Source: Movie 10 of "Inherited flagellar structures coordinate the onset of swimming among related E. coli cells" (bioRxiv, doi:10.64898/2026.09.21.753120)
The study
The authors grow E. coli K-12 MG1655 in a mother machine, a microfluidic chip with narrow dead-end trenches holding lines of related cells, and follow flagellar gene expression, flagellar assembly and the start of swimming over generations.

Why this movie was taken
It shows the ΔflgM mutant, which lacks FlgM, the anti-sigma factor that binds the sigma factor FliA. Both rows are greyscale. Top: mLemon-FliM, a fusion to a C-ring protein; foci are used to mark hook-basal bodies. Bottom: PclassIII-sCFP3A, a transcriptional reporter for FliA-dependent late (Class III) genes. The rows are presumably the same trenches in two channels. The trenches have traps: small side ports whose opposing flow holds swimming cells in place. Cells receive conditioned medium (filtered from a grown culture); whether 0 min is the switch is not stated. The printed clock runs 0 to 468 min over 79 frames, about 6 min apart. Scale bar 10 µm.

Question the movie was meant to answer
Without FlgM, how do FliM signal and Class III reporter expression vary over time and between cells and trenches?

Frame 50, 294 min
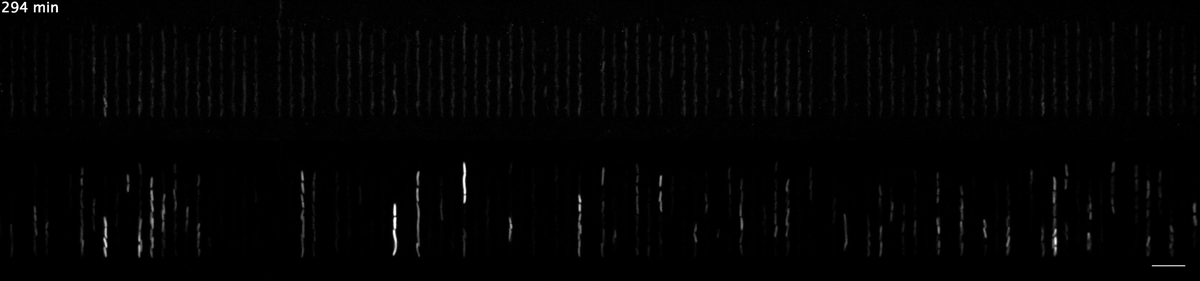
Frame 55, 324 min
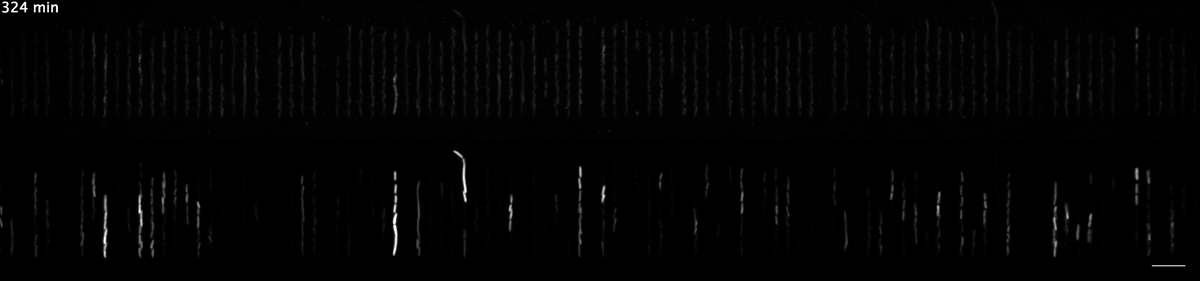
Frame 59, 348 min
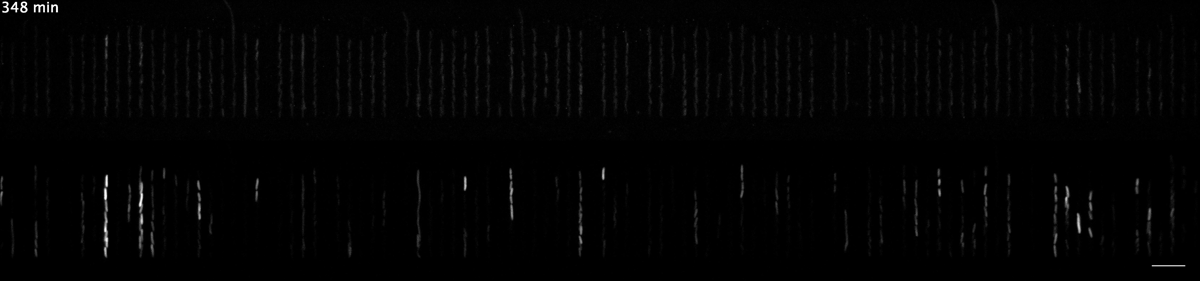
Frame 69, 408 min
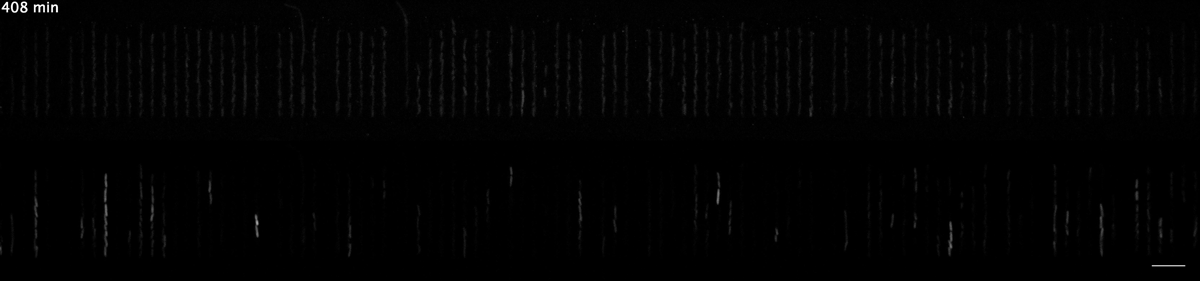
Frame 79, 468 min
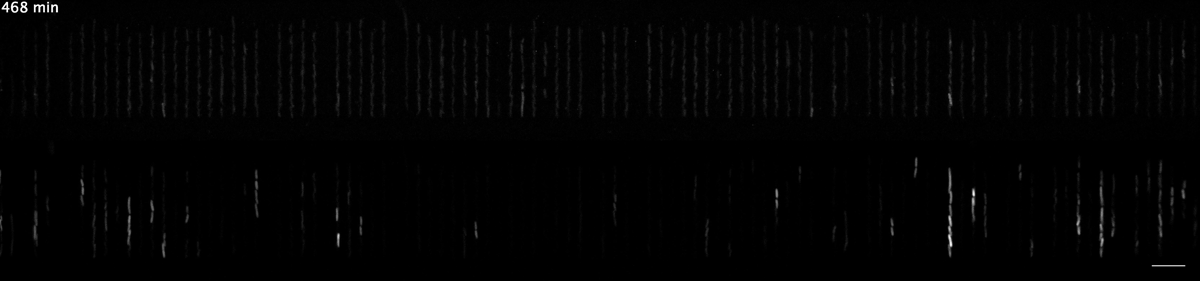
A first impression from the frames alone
A ΔflgM closed-end cell stays FliM-bright but Class III-dark for more than an hour. Frames: from about 384 min, possibly earlier, the closed-end cell has clearly more mLemon-FliM than its neighbours and keeps it to 468 min. Reporter-positive cells leave the mouth of this trench around 384-390 min, and I then see no clear PclassIII-sCFP3A in the same trench. Established: without FlgM, FliA should act once made, and fliA is expressed with the Class II genes. Inference: this is far outside the roughly 6 min FliM-to-reporter lag in the summary. It suggests a second block between Class II output and Class III transcription, such as little FliA protein (translation or proteolysis), a non-growing cell retaining FliM, or a mutant reporter. A dead or autofluorescent cell is the main dull explanation.

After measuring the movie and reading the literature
Stalled cell glows yellow without late flagellar signal
One bacterium at the closed end of its trench slowly brightens in the yellow FliM channel while its late-gene reporter stays dark, but it has stopped growing, so the signal more likely reflects a stalled or dying cell than a hidden block in the flagellar cascade; what the yellow glow is made of was not tested.

What is seen. In trench x=811 the closed-end cell climbs in the mLemon-FliM channel from about 9 to 36 display units between roughly 306 and 468 min and ends 1st of 81 occupied closed ends, while its Class III reporter stays at 0.1-0.5, below the median inactive cell. The reporter-positive pair leaving the mouth by 384 min is real. Rows are paired correctly and nothing is saturated.

What could not be tested. No viability, phase, mKate2 or fusion-free control is available, so neither death nor the source of the yellow signal is shown.

Why the 'second block' reading fails for this cell. It has stopped growing: length 8-10 px with one outlier, boundary at rows 106-107 in all frames sampled from f63. Arrest before f63 is likely but less certain. The expected FliM-to-reporter lag concerns cells that grow and switch on the cascade; in this movie no FliM bin at 40-60 units and only 4.5% at 30-40 lack reporter. Movie 7 agrees: 76 of 76 FliM-bright trench-frames carry Class II signal.

The exceptions. Ten of 98 trenches hold a FliM-bright, reporter-dark stretch of at least three frames. Four are static (x811, x245, x522, x649), five move outward and one is undecided. So arrest explains the nominated cell and resembles three others, but not every case. Three static or suspect cells (x846, x407, x464) are not brighter than the field. A blind count of static cells failed, so no rate can be given.

The best control is a single cell. In Movie 6 one of 16 trenches holds a long cell about seven times brighter than its surroundings in the FliM channel, with Class II reporter below 8 in 23 of 23 frames. FliM is a Class II product, so yellow signal there arises without normal induction. In Movie 8 a growing lineage stays Class III-dark for about 70-75 min and then turns on, so a real delay can be detected.

Inference. Lost dilution predicts three- to four-fold; 4.4- to five-fold is seen. I put 75% on arrest as the cause and 55% on autofluorescence as the main signal. Stressed E. coli raise flavin fluorescence (PMC6092379), though flavins are poorly excited at 508 nm.

The paper's text passages and Figs 3, 4, S8-S10 do not report such cells; S9B does count fewer Class III than Class II pulses in ΔflgM. A growing lineage at x=684 (1 of 98), with under two-fold excess, is the only lead worth a check.

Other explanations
1. Second block between Class II and Class III in a live cell (little FliA, Lon proteolysis): about 8% for this cell. For: FlgM protects FliA from Lon; x684 shows the state can occur in a growing lineage. Against: the nominated cell does not grow; reporter below 2 in only 4.5% of FliM bins at 30-40 units and 0% at 40-60. No FliA measurement exists.
2. Arrested cell still making basal mLemon-FliM, undiluted: about 20%, included in arrest. Against: CFP does not rise with it, though the Class III promoter may have no leak.
3. Retention of old FliM only: about 5%. Against: several-fold rise at constant length.
4. Reporter-null mutant: about 2%. Lineages in the same trench express it (f35-53, f61-65); a mutation private to this cell is not excluded.
5. Row misalignment, saturation, repeated frames: under 2%. Bleed-through cannot be measured from the display but would run from bright CFP, absent here.

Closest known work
Nearest, opened: PMC6092379. Stressed E. coli raise green flavin autofluorescence, needing new protein synthesis. Same: rising yellow-green signal in stressed cells. Differs: drug and chemical stress, flow cytometry and fluorimetry, shorter excitation wavelength. Left as new: only that one ΔflgM cell in a mother machine shows a compatible rise, of unproven origin.
PMC7193368 (opened): CFP-channel light arrests E. coli, YFP light far less. Differs: 15 exposures of 0.5-1 s at 1 min against 80 ms per 6 min; not shown to apply.
PMC7549644 (opened): ΔflgM raises fliC transcription about four-fold; states FlgM protects sigma28 from Lon, citing Barembruch & Hengge 2007 (ref. 47 of the source, not opened). Differs: bulk; no FliM-high, Class III-low cells.
PMC9231254 (abstract only): flavin autofluorescence as a metabolic readout in another bacterium.

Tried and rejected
- Blind census of static cells: failed. It flagged 67 of 98 trenches because the fixed end wall dominates the correlation, so I have no rate of arrest, nor of brightening among arrested cells.
- 'All static cells brighten': rejected (x846, x407, x464).
- 'Only static cells are bright and dark': rejected (5 of 10 trenches move).
- Axial texture: core CV 0.086 against median 0.115 in bright reporter-positive cells, within their 10-90% range (0.062-0.208), so it does not separate diffuse from focal signal.
- Linear against exponential rise: not distinguishable (r 0.96 against 0.97).
- Movie 9: no FliM channel, and display saturated.
- Movie 6 near threshold: 10 of 34 further bright trench-frames, in 8 other trenches, were Class II-dark; 9 of the 10 come from trenches peaking at 20-21, near noise, so I do not use them.

